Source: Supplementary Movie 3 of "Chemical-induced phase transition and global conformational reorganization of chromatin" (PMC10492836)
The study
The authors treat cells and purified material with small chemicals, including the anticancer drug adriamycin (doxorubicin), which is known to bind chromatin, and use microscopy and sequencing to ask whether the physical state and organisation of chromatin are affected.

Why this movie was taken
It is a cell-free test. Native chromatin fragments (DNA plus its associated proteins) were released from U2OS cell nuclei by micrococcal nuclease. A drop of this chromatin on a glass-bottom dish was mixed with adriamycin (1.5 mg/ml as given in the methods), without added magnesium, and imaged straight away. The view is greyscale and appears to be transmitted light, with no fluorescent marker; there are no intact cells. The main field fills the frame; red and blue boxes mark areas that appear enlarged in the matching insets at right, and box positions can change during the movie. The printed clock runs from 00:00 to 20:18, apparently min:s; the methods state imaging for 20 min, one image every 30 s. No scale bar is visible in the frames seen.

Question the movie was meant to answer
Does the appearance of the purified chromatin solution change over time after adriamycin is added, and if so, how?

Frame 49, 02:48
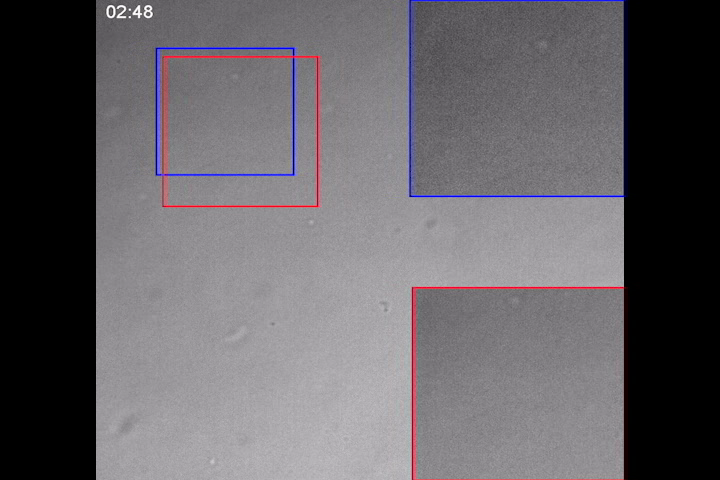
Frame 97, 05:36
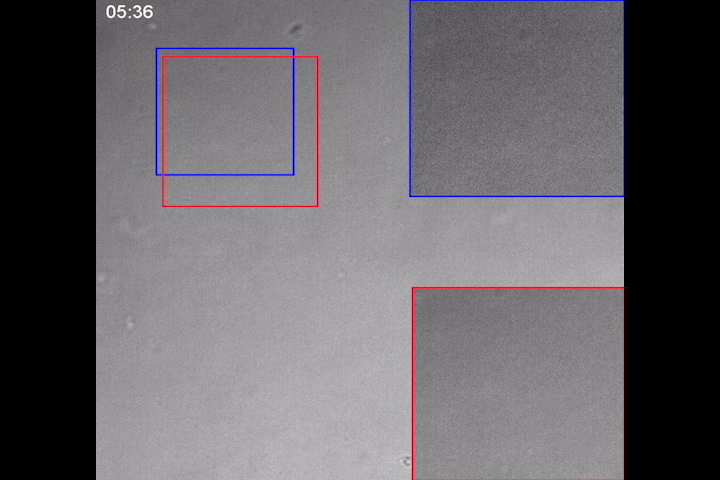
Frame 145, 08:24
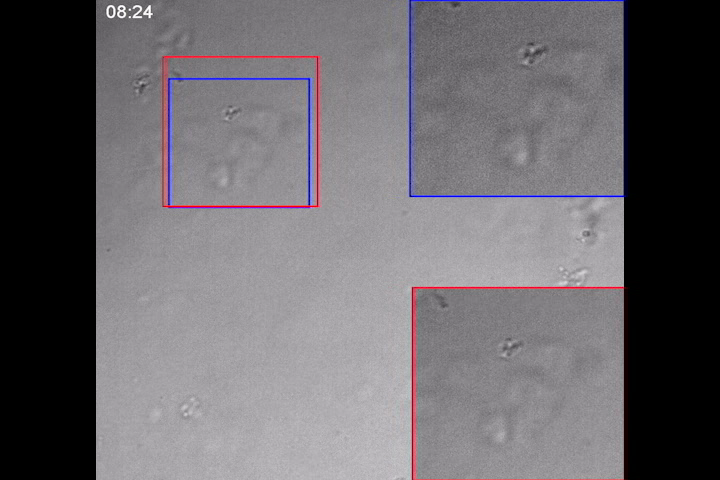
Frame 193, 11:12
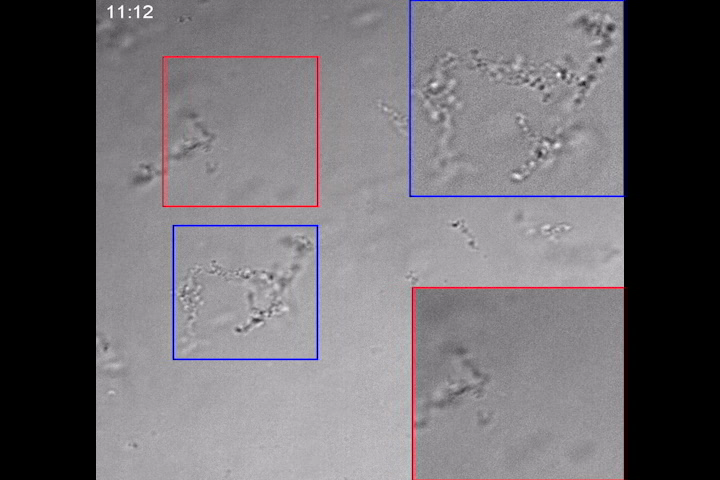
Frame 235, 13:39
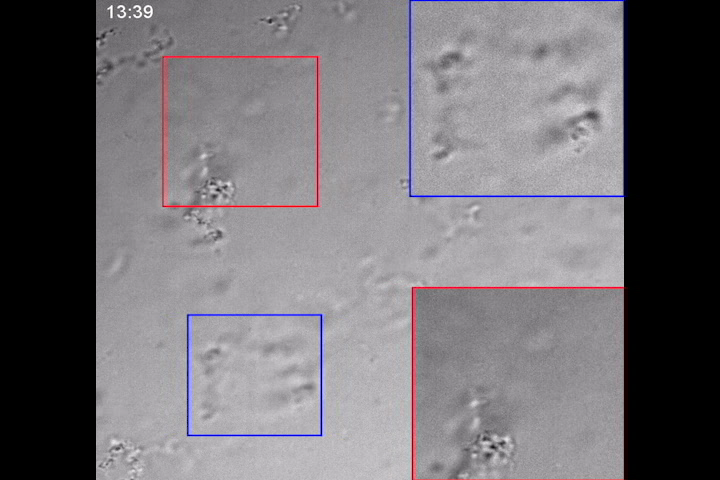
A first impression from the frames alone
Aggregates arrive already large after about six clear minutes, without a visible stage of many small grains. Seen: the field is nearly clear at 05:36. A multi-grain cluster is present by 06:18. From 08:03 broad pale shadows appear, which resolve by 10:51 into a branched assembly about a quarter of the field wide. No haze of single grains comes first in this plane. Established: chain-like clusters form when smaller clusters collide and stick, and large ones settle faster than small ones. Inference: assembly probably happened above the focal plane, so the six-minute delay may measure mixing plus settling, not drug-chromatin reaction time. The alternative is a real lag, such as drug-driven histone loosening, followed by very fast assembly.

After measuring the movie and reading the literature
Chromatin clumps may enter focus already assembled
In one movie of chromatin mixed with a drug, large branched clumps come into the microscope's single plane of focus with no earlier stage of many small grains there, so the wait before they appear cannot be read as the drug's reaction time.

The tests that would settle this (z-stack, stirred turbidity, drop height) do not exist for this experiment, and the two indirect ones I could run were inconclusive: tracking the blur into the sharp clump and contrast polarity, clean in 0 of 2 boxed assemblies. All that follows is one movie and one field.

Native chromatin mixed with adriamycin ends as branched clumps tens of micrometres across. If they were built in this plane, lone grains should first become numerous. They do not: isolated grains average about 7 per image to 05:36 and about 11 from 05:57 to 08:03, a real but small rise, while the largest group reaches 159 peaks at 10:51. Lone grains are visible from the start, so the method can see them. Both boxed assemblies appear as blur before they sharpen, and the first blurs again by 14:21. Against this, coarse contrast of the first keeps rising after it is sharp, so it may still have been growing.

The six clear minutes are less clear than described. A chain is present at 00:00 and leaves focus within two minutes. Occupied area rises gradually from 2% to 4.8% at 06:18 and about 40% at the end. The cluster at 06:18 emerges from beneath an inset, so its arrival is unseen. Objects also drift sideways.

In Movie 4, purified H1 with adriamycin shows large aggregates in the first non-blank image, with blurred ones building later. That repeats the ready-made look but not the delay, in a different material. In Fig. 7b, Hoechst with DNA shows fine grains before large clumps, so the assay can display that stage; drug with DNA and chromatin alone stay clear. The adriamycin panels there are this same recording.

The likeliest reading (about 0.65) is that the boxed assemblies formed largely outside the plane and moved into it, making onset an arrival time. What moved them is untested. A fall through the whole drop is not supported, on an assumed clump thickness. A chemical lag (0.2) and focus drift (0.12; one neighbouring pair argues against it) remain open.

The paper shows the sequence but does not discuss delay, settling or focal height in the passages read. Settling of chromatin condensates onto glass is known practice (PMC10161002), and drug-induced chromatin aggregation has been followed by turbidity (PMC2660295). What is left is a caution about reading kinetics from one plane.

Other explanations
1. True chemical lag then assembly or growth in place. For: gradual area rise, modest grain rise from 05:57, coarse contrast still rising in focus. Against: chain at 00:00; blur first; H1 + adriamycin shows no lag, though a different material. About 0.2 as main cause; 0.4 as contributor.
2. Focus or stage drift across already formed clumps. For: several objects cross focus. Against: neighbours differ at one time - a dark clump stays partly in focus 15:03-20:18 while the assembly beside it goes from pale to sharp (1 pair, by eye). About 0.12 as main cause.
3. Sideways inflow of assembled clumps. For: drift, first cluster from under the inset. Against as sole cause: boxed assemblies sharpen inside the field. Included in the best explanation.
4. Drug crystals or dust. Against: adriamycin + DNA fraction and chromatin without drug stay clear to 20 min in the panels shown. Earliest particles could be debris or pre-existing aggregate. About 0.03 for the large assemblies.
5. Display: repeats and hidden field explain the unverifiable 06:18 arrival only.

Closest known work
Nearest opened: PMC10161002 (passages): chromatin condensates settle by gravity onto glass before imaging; glass preparation changes motion and shape. Same: settling to the imaged surface is ordinary practice. Differs: nucleosome arrays in salt, not onset timing. What is left as new: only the caution that onset in this adriamycin movie need not be reaction time.
PMC2660295 (passages): mitoxantrone aggregates soluble chromatin, by turbidity, far less DNA. Differs: other drug, dose not time. It cites Rabbani 1999 on daunomycin-induced chromatin aggregation and a 2007 adriamycin/idarubicin chromatin comparison (neither opened).
PMC8557566 (passages): chromatin globules of about 0.5 um that associate into complex 3D structures and sediment.
PMC9564186 (passages): gel-like fibrous chromatin aggregates without KCl at 2-40 mM Mg.
PMC3012653, PMC8580436 (abstracts only): settling and diffusion of particles in culture vessels.
PMC10492836 (source, opened): same data; arrival not discussed in passages read.

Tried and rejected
First detection script failed on mask shape. First object count kept overlay residue, replaced by a check. Template tracking before 09:48 and block flow were too weak to carry a claim. Contrast polarity as a direction-of-travel marker dropped: mixed within and between the two boxed assemblies. Field brightness rises from about 143 to 161, uncalibrated, not read as turbidity. A flat isolated-grain count, stated in my first version, is withdrawn: it rises about 1.7-fold from 05:57. Six minutes as fall from the drop top not supported (inference).

